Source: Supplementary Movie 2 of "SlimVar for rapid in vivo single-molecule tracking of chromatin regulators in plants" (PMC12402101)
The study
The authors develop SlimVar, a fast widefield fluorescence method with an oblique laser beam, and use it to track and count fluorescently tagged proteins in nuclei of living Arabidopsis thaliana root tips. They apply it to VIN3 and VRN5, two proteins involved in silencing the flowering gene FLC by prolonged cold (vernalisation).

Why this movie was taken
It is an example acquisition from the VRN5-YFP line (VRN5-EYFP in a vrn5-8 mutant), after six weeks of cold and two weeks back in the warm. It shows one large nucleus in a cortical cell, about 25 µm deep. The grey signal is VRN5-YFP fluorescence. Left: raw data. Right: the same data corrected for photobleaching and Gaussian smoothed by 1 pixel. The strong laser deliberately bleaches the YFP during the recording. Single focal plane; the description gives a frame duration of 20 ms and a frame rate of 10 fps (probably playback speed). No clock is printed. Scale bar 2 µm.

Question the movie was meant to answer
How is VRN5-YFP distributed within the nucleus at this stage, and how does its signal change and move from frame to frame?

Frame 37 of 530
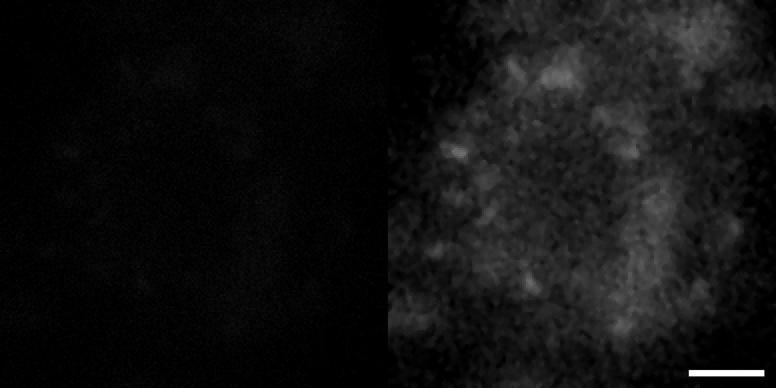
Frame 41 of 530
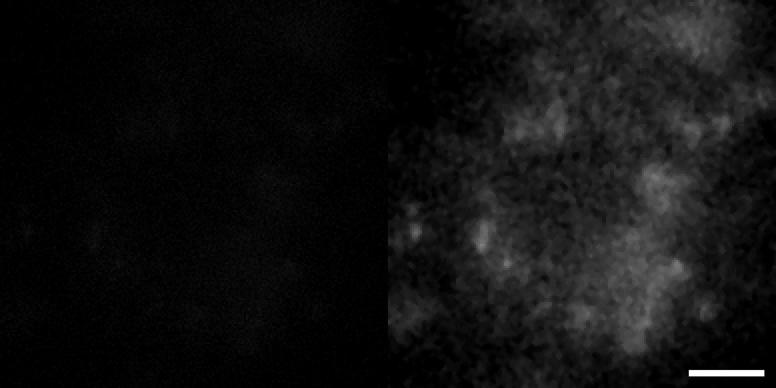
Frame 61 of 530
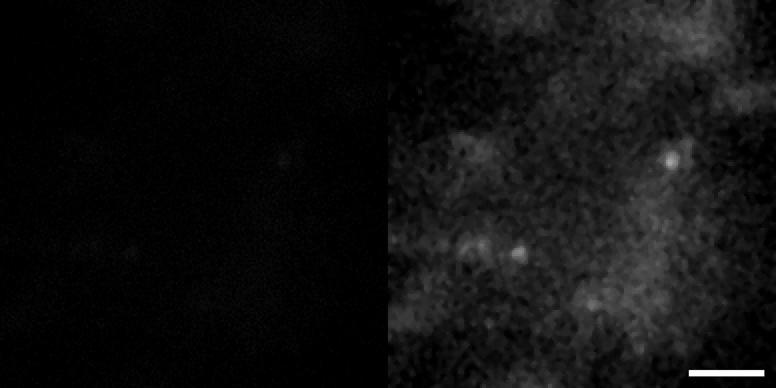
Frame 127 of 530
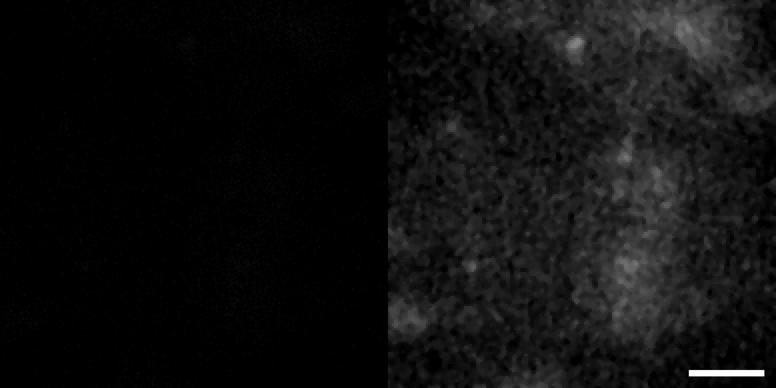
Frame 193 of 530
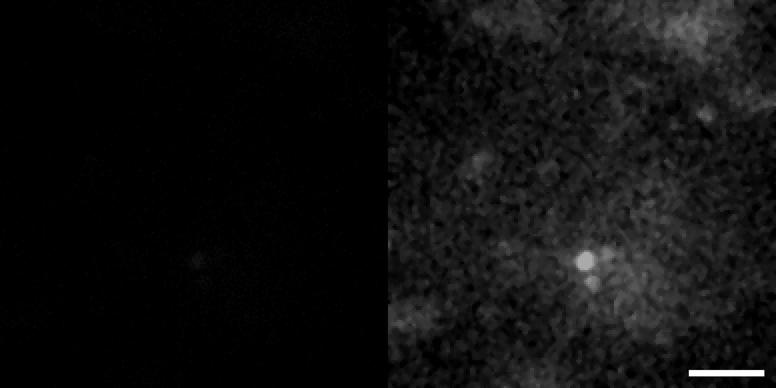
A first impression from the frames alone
One peripheral site seems to be re-occupied by VRN5 across nearly the whole recording. In the contact sheets a spot or patch lies within roughly 0.25 µm of one place at frames 31, 136, 257, 498 and 521, with looser neighbours at 16 and 272. That spans nearly 10 s. The notes treat these as unrelated events. By eye, with about 95 spots in the sampled frames spread evenly over the nucleoplasm, I would expect fewer than one per such disc. The excess is suggestive, but positions were read by eye and the sampled frames were not chosen at random. A stable chromatin site that captures successive VRN5 assemblies would explain it. So would one chromatin-held assembly with mostly dark tags, or a local chromatin channel that concentrates traffic. FLC is unlabelled, so the site has no identity.

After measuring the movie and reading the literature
No evidence for a special VRN5 docking site
In the one nucleus filmed, glowing VRN5 spots do reappear near one place by its edge, but in frames not used to pick that place it was visited only twice, which is within chance for such a crowded nucleus, although a weak preference cannot be ruled out.

What cannot be tested comes first: FLC is unlabelled, no untagged nucleus is among the movies, and there is one nucleus at this stage. The claim checked is therefore only whether one place near the nuclear edge is visited more often than its surroundings predict.

Spots are present at 5 of 5 cited frames, two of them faint, and 4 of 5 lie within 0.25 µm of their common centre. Whole-image drift is negligible.

Following all 530 frames, 8 of 1,145 short tracks touch the site, each for 20-80 ms. An average nucleoplasm disc receives about 3.5 visits and the busiest up to 15, so the site is in the upper range, 84th-97th percentile, but not outstanding. After the opening frames it has four visits against 2.3-3.0 expected.

The main test drops the frames that suggested the site. Then 2 of 369 tracks visit it, against 1.0-1.3 expected (p = 0.26-0.38). Nine variants of threshold and exclusion give p = 0.10-0.51. Corrected for choosing one place among many, p = 1.0. A random sample of 48 frames usually contains some disc with four to six visits, so noticing one is expected. The scan does find a stationary source: its strongest hit lies on a fixed bright blob.

Several results point the other way. Uncorrected whole-movie tests reach p < 0.05 in many settings, but reuse the suggestive frames. The displayed frames were richer at this site than any of 40 random samples. All nine held-out counts are slightly above expectation, and the test would detect a two-fold preference only 16-39% of the time. A weak preference remains possible; a strong, roughly five-fold one is unlikely. Most tracks are also shorter than the paper's three-frame minimum, so some may be noise.

Across this nucleus, spots seconds apart share small patches slightly more than blurred controls, and late spots favour patches bright before bleaching. This fits the heterogeneous VRN5 signal in Fig. 3; its cause is untested and nuclear borders inflate it.

The figures showing VRN5 (Figs 3-7) and Supplementary Figs 1, 6 and 10 contain no map of repeat visits. The text reports VRN5 residence of 26-64 ms at labelled FLC and recordings long enough to capture photoblinking, so brief reappearing spots are expected. The nearest analysis in another system is Sox2 cluster mapping. Other movies cannot test this site. A decisive test needs labelled FLC, many nuclei and an inert nuclear YFP.

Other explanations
1. VRN5-rich patch or chromatin channel (about 15% as the main reason here). FOR, nucleus-wide: tracks over 2 s apart are 6-10% more clustered at 0.1-0.35 µm than after 8 px jitter and 17-18% more than after 15 px jitter; late spots favour early bright patches (z about 9) and the two late occupancy maps correlate, r = 0.67 at 9 px smoothing. AGAINST as special here: the site is near the 73rd percentile of early fine-scale brightness (the reference area is a rectangle of pixels, so approximate), and busier places exist, e.g. (290,126), (330,146), (145,265). Even (290,126), the strongest clear of fixed blobs, does not pass the scan limit (-7.8 versus -8.3). Jitter blurs nuclear borders and inflates the excess.
2. Stable chromatin site capturing successive assemblies (about 6%). FOR: repeated brief visits; visits slightly above expectation. AGAINST: no significant held-out excess. A 2- to 3-fold preference is not excluded.
3. One held assembly with mostly dark tags (about 3%). AGAINST: scatter over 0.54 µm and movement within the visit at frames 133-136. Chromatin motion could broaden this.
4. Fixed autofluorescence or camera artefact (about 1%). AGAINST: late mean 25-30 here versus 84-89 on the fixed top-right blob. The top scan hit, (298,34), lies on that blob and serves as a positive control for a fixed source; my rough outline includes it, so that outline is generous. Plastids and walls autofluoresce more than nuclei. No untagged movie was available.

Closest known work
Nearest opened: PMC12402101 (source): short VRN5 visits at labelled FLC after return to warm. Same protein and stage; differs in that FLC is labelled, VRN5 carries mScarlet, and repeat visits to one place are not mapped.
PMC4381973 (opened, passages): Sox2 binding sites in live mouse stem cells, pair correlation and arrival times inside clusters. Same kind of analysis; different protein, dye, 3D, long-lived binding.
PMC7873255 (opened, passages): PRC1 tracking, mostly mobile, low target occupancy, more stable in Polycomb bodies; animal cells.
PMC7618248 (opened, passages): SlimVar stoichiometry of VIN3 and VRN5; no recurrence in the passages read.
PMC4095940 (abstract only): local oversampling by P-TEFb.
What is left as new: nothing established for this site.

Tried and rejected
Drift, repeated frames, fixed background. Uncorrected whole-movie tests were mildly significant but not held-out or scan-corrected tests. One combined script gave no output and was rerun in parts. Scans of Movies 1 and 3 used every 4th and every 2nd frame.

